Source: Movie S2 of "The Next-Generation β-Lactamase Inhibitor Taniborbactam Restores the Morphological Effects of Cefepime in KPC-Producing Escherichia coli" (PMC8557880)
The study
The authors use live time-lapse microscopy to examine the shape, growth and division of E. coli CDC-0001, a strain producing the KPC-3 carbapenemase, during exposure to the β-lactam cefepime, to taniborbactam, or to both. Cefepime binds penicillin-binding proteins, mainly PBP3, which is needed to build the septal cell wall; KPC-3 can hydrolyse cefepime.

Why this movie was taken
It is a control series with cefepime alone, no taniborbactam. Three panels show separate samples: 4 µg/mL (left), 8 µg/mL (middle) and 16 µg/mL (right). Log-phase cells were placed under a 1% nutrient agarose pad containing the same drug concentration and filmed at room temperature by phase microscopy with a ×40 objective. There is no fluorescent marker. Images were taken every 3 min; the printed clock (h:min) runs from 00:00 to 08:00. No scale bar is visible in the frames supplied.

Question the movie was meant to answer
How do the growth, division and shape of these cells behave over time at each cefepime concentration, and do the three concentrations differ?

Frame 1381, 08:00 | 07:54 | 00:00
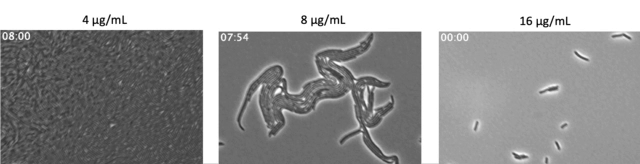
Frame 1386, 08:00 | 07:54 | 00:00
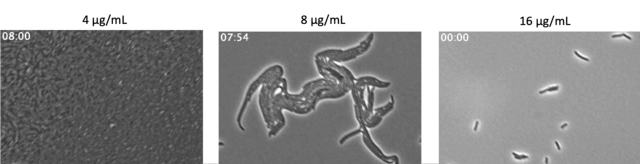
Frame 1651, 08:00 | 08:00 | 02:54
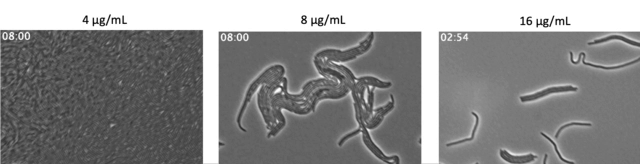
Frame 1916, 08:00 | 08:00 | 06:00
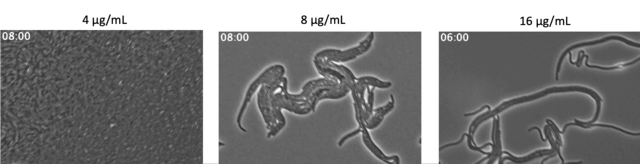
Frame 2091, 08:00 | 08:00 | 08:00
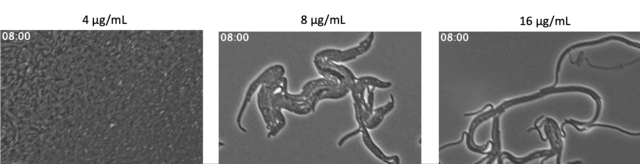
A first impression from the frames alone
A wall swelling lasts over an hour and a half, then the whole visible filament empties within one frame interval. Frames: a bright local swelling is hinted at by about 04:15, is clear by 04:50, and persists at 06:00. Between 06:27 and 06:30 the dark cytoplasm is lost on both sides of it at once. Established: PBP3 inhibition gives filaments, and β-lactam bulges usually precede lysis; the notes cite minutes of swelling for cephalexin. Inference: the slow course could mean that residual hydrolysis or wall repair holds the defect near balance until it fails. Loss on both sides at once argues against a closed septum between the visible parts.

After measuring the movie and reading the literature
Slow swelling, then sudden bursting of one filament
One drug-stretched bacterium carried a visible swelling for about an hour and a half and then lost its contents within three minutes; a few equally slow swellings (3 of 33 bursting events) occur where the drug-destroying enzyme is blocked, so the enzyme is not required for the slowness, though a contribution is untested.

What is untested comes first: no movie has an inactive KPC, a 37 C condition or a permeability dye, so why this defect lasted so long cannot be settled.

What is seen is solid. At 16 ug/mL cefepime, one eighth of the MIC, one thin filament near the upper edge develops a local loss of dark core with a brightening halo. Core darkness relative to its flanks falls unevenly from about 0.88 to 0.43 by 04:54 and to 0.12 just before collapse. The swelling is clear for 93-99 min after a weak precursor. Between 06:27 and 06:30 the halo on both sides falls by about 86%; the fall in core darkness is smaller (21-28%) by the projection used. A neighbour and the background do not change, and a dark smudge stays at the site. It is the only lysis detected in this panel, which began with 7 segmented objects; the 8 ug/mL panel has none. Loss on both sides argues against a closed septum between the visible parts, but one end is outside the view.

The proposed cause, residual hydrolysis keeping the defect near balance, is not required. With KPC-3 blocked by taniborbactam, two filaments in S1 and one in S5 also swelled for at least 90 min and then lysed, and two S5 swellings outlasted the record.

The count also cuts the other way. Of 33 lysis candidates in S1 and S5, only 3 had such a long swelling; most showed none or a short one. Slow swelling is therefore a minority behaviour, room temperature alone does not explain it, and my earlier wording that it is common is withdrawn. One of one against 3 of 33 gives p=0.12: a KPC or dose effect is neither shown nor excluded.

The source paper describes bulging then lysis with the inhibitor and at 128 ug/mL, says this takes minutes, and states that 8 and 16 ug/mL cells did not lyse. This filament is a single exception to that last statement. Figs 1-5 and the supplement text were examined; none of the figures shows this event or plots bulge lifetime, and 16 ug/mL cefepime alone is not plotted.

In print, cephalexin bulges at 37 C last about 3 min, while a small fraction of slt, tolQ and tolR mutant cells form very stable bulges. What remains new is small: one slow lysis at 1/8 MIC without inhibitor, with three counterparts under inhibitor.

Verdict: observation confirmed; interpretation partly supported, because the single-compartment inference fits but the enzyme explanation is unnecessary and untested. A new case of a known kind, of low to modest interest.

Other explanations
1) Residual hydrolysis or repair holds the defect near balance. For: 1/8 MIC, only this filament lysed, and slow cases are a minority (3/33) when KPC is blocked. Against: those 3 exist, and n=1 here; p=0.12. About 0.25 as a contributor. 2) Room temperature slows swelling. For: the cephalexin lifetime of about 3 min was measured at 37 C. Against: at the same room temperature most lyses in S1/S5 had short or no visible swelling, so temperature alone does not fix the duration. Untested; about 0.35 as a contributor. 3) A persistent 'cellular void' as the early stage: the core gap comes first, but the paper's voids last 12 +/- 10 min; about 0.15 for the first half hour. 4) Out-of-plane buckling: tight U-bends and offset ends favour it; residue and terminal brightening oppose it; about 0.1. 5) Focus, splice or crossing cell: below 0.02.

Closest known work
Nearest: PMC8372035 (opened): same sequence of bulge, swelling, lysis; cephalexin, 37 C, lifetime about 3 min on average, tens of minutes with osmotic support. PMC7082316 (opened): cephalexin; bulge duration depends on genotype, and a small fraction of slt, tolQ, tolR mutants form 'very stable bulges', so stable bulges in a minority of cells are known. PMC10333910 (opened): bulge and lysis within about 10 min in an example cell; ESBL isolates with clavulanate; also 27 C. PMC4367913 (opened): CTX-M-1 E. coli filament then recover; passages read give no bulge timing. PMC8557880 (source, opened). Left as new: one roughly 95-min swelling ending in lysis at 1/8 MIC cefepime without inhibitor in a KPC-3 strain, plus 3 such cases with inhibitor.

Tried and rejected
My earlier wording that long bulges 'commonly persist' here was wrong: a count gives 3 of 33, and it is withdrawn. So is the idea that the movies contradict 'within minutes' as the usual course; they only show exceptions. Count basis: 18 S5 and 16 S1 detector hits, one S1 hit (2x, about 92 min) removed as a growing cell that moved. The 33 still include edge, cluttered or repeat hits (S5 hits 0 and 4 are the same bundle; hits 5 and 7 lie near the masked clock), so 33 is an upper bound on true lyses, and swellings were scored by eye. The 4x S1 swelling lay above the a check crop and was scored from a check. Bright-spot searches mostly found loop gaps and were not used. First clock crops missed the clock and were redone. The detector finds visible lyses, so its zeros in S2 8 and S3 count; it was not run on S2 4 ug/mL. Filament elongation after bulging was not measured.

